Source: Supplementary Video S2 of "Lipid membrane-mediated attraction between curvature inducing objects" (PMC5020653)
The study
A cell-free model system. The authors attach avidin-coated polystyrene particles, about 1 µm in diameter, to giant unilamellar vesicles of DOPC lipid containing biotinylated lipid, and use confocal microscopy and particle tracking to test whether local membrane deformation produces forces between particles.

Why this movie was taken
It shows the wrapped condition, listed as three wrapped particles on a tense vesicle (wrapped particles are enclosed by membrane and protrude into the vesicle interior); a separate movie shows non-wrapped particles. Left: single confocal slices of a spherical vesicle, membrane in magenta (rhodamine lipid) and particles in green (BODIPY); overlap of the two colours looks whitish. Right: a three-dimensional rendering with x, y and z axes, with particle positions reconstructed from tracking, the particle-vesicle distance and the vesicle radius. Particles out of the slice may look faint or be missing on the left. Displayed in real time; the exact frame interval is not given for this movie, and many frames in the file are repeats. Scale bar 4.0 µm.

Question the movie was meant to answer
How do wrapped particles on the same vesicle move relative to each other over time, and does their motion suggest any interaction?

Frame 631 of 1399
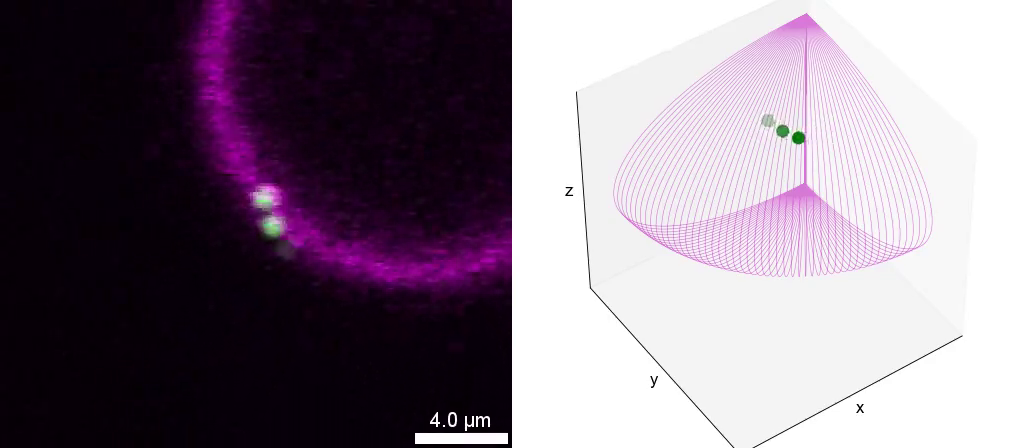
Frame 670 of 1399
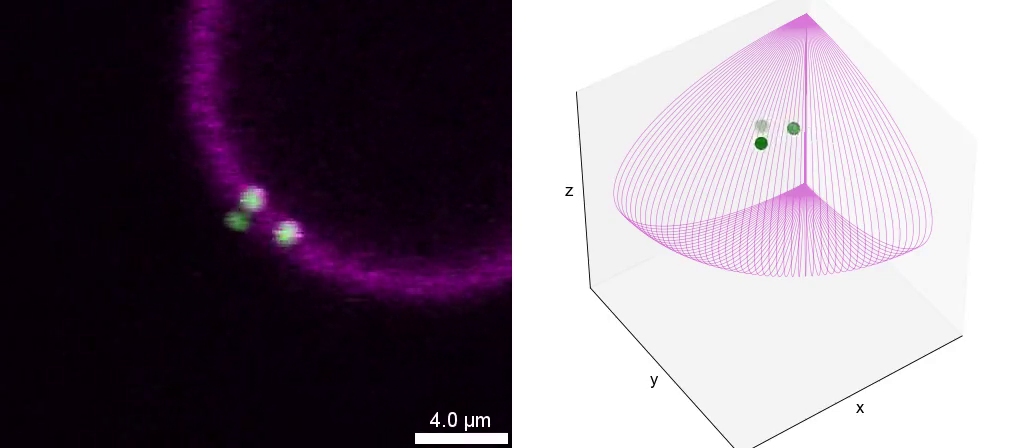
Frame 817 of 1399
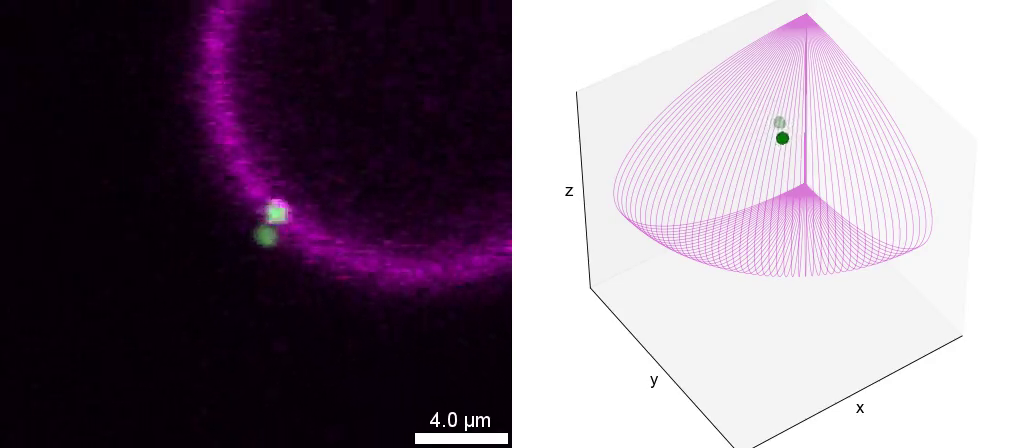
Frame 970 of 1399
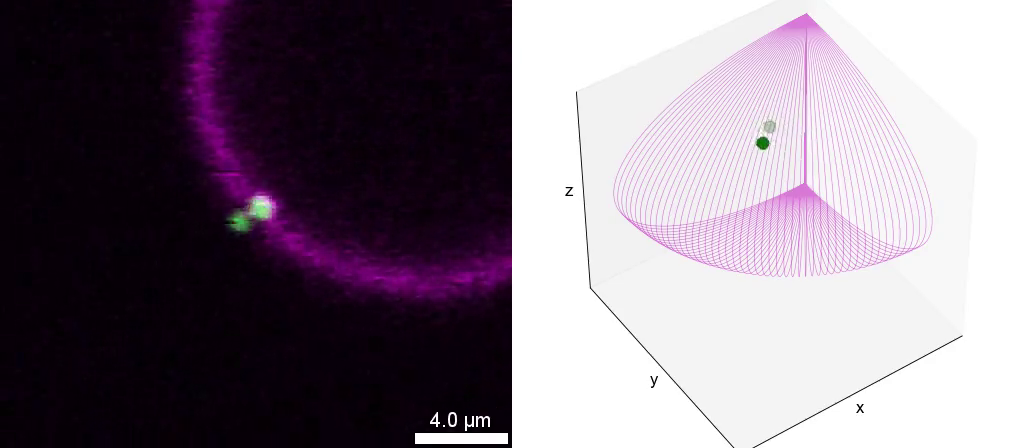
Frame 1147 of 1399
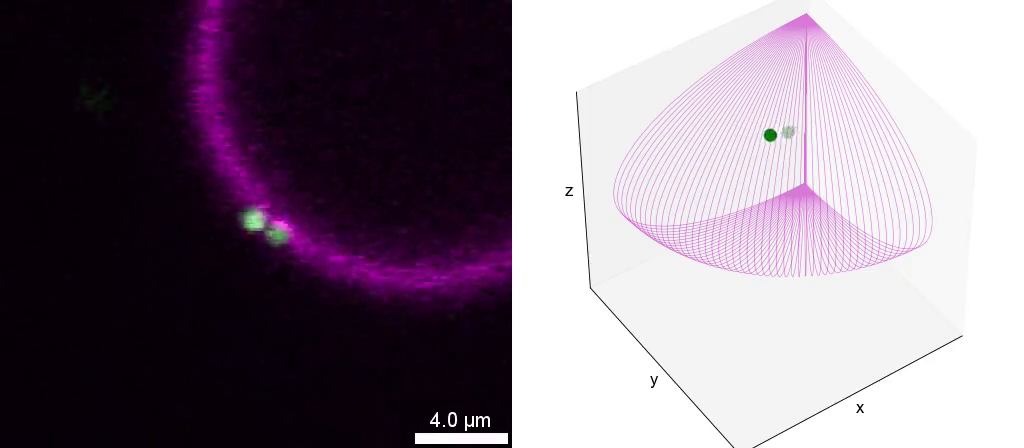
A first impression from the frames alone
A long-lived, freely pivoting pair that later separates: reversible attraction without bonding. Seen: two particles keep an in-slice gap of about 0.9–1.4 µm for roughly 600 file frames while the line joining them rocks and turns by up to about 100° (e.g. 631, 817, 879, 1039, 1119, 1199). They then separate along the contour to about 3.5 µm (1279, 1319, 1324). Established: biotin–avidin bridges rarely release on this timescale, so separation argues against a bridge. Inference: a shallow attraction that allows rotation and thermal escape, plausibly from overlapping membrane deformations. Identities are uncertain where images merge near 1051–1060, and the third particle is untracked, so this is strong suggestion and not proof.

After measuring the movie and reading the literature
Two beads stay touching, pivot freely, then part
One pair of 1-micrometre beads on one lipid vesicle stayed about a bead-width apart for some 670 movie frames while turning around each other, then drifted apart; this fits the reversible attraction the paper reports, though this one pair may be held more tightly than the published force curve predicts.

What could not be tested comes first. There is one long-held pair, one release and one movie of wrapped beads; the vesicle radius could not be recovered, so 3D distances and depths are inferred.

Beads attached to a soft membrane can feel each other through the dents they make. The source paper reports that wrapped beads attract reversibly and cites this movie for it. The first reader's main claim is therefore real but already the paper's.

The pixels support the description. Of 7 close approaches between beads in this movie, 1 lasted: beads 1 and 2 stayed together from 580 to 1246, while the other 6 ended within 21 frames. Between 631 and 1243 their gap was 1.09 µm (5-95%: 1.02-1.23) as the line between them turned through about 170°. They then parted to 3.66 µm, and later came back to 1.38 µm without settling. Tracks are continuous apart from two overlapped samples.

Was the hold shallow, as the reader proposed? The gap is close to the bead diameter and its spread, 0.059 µm including noise, hardly grows with time. Pairs simulated in the published potentials (read by eye) spread 0.15-0.17 µm and almost never stay below 1.7 µm for so long at the measured mobility. A narrow well of about 4-5 kBT would. But the dwell alone does not decide it: allowing excursions to 2.1 µm, 4-19% of simulated pairs last, and 20-38% at half the mobility. And if the vesicle is small and both beads sit equally deep, the reconstructed distance is 1.60 ± 0.22 µm, compatible with the published curve.

Depth matters, then. Bead 1 is in best focus farther out than bead 2 in 4 of 4 phases, by 0.21-0.96 µm, weakest at 800-1020. Letting it sit 0.4-0.6 µm farther out makes the 3D distance nearly constant at 1.11-1.16 µm, though that fit assumes constancy. It is not bare: after separation it carries membrane signal like the others, and its averaged position differs from theirs by only about 0.15 µm.

Non-wrapped beads in S3 meet only briefly (15 encounters, longest 36 frames), with faster motion. S1 cannot test this.

My reading: reversible attraction is shown and known; a tighter, pivoting contact for this one pair is somewhat more likely than not; its cause (neck, remnant, linkers) is untested. The authors' coordinates, or two-colour stacks of a pair before, during and after contact, would decide.

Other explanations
1. The paper's curvature attraction alone, about 35%. For: reversible; absent in S3; equal-depth reconstruction can match its range; dwell possible if mobility at contact is low or excursions to 2.1 µm count. Against: narrow, orientation-independent in-slice gap.
2. Chance proximity of non-interacting beads, under 2%. For: only one long dwell. Against: simulation 0-0.1% within 1.7 µm and 0.9-11% within 2.5 µm; S3 longest 36 frames, roughly 130 after scaling for mobility.
3. Weak lipid-remnant bridge, about 15-20%, overlapping the best explanation. For: contact distance; Fig 3a-c shows such bridges. Against: the paper calls them irreversible, this pair parts; no distinct remnant seen, but the contour would hide one.
4. Bead 1 not wrapped, about 20%. For: outward focus shift. Against: when isolated after separation its red excess over adjacent membrane is 82, like beads 0 and 2 (72, 89), while a free bead's total red is 21-37; its averaged position relative to the membrane differs from theirs by only about 0.15 µm, against about 1 µm expected for a non-wrapped bead.
5. Projection or identity artefact, about 5%. Against: continuous tracks; gap 1.03-1.13 µm in every orientation bin.
6. Axial colour shift or out-of-slice membrane: red/green falls with position outside the contour for all 3 beads, so colour is not evidence of unwrapping.

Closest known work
Nearest, opened: PMC5020653 (source). Same: reversible attraction of wrapped beads, this very movie. Differs: it reports a broad average well with minimum near 1.3-1.4 µm; left as new is only the description of one pair at about 1.1 µm that pivots and releases, and a possible unequal depth.
PMC11363220 (passages read): beads deforming a deflated vesicle attract and can come into contact as the membrane remodels; there the beads are not attached to the membrane and are confined against a substrate.
PMC10870171 (three membrane-wrapped spheres, known from its title in PMC11363220's references): could not be opened, so not tested.
PMC8727768: keyword search only, no match.
Koltover 1999, Ramos 1999: known only through the source text; irreversible aggregation.

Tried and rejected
- Scale bar first read as 105 px, including the white margin; corrected to 93 px.
- Radius from the authors' 3D dots: residuals flat from 10.5 to 20 µm, undetermined.
- First peak finder caught the white margin; replaced.
- Bead colour as a wrapping test: confounded by position in all beads.
- Averaged red profiles: bead 1 is not bare; partial wrapping or a longer neck stays open.
- My first claim that the published well is all but excluded by dwell time: weakened by the wider exit limit and lower mobility.
- A general "contact bond between wrapped beads": not supported; other approaches in the movie were brief.

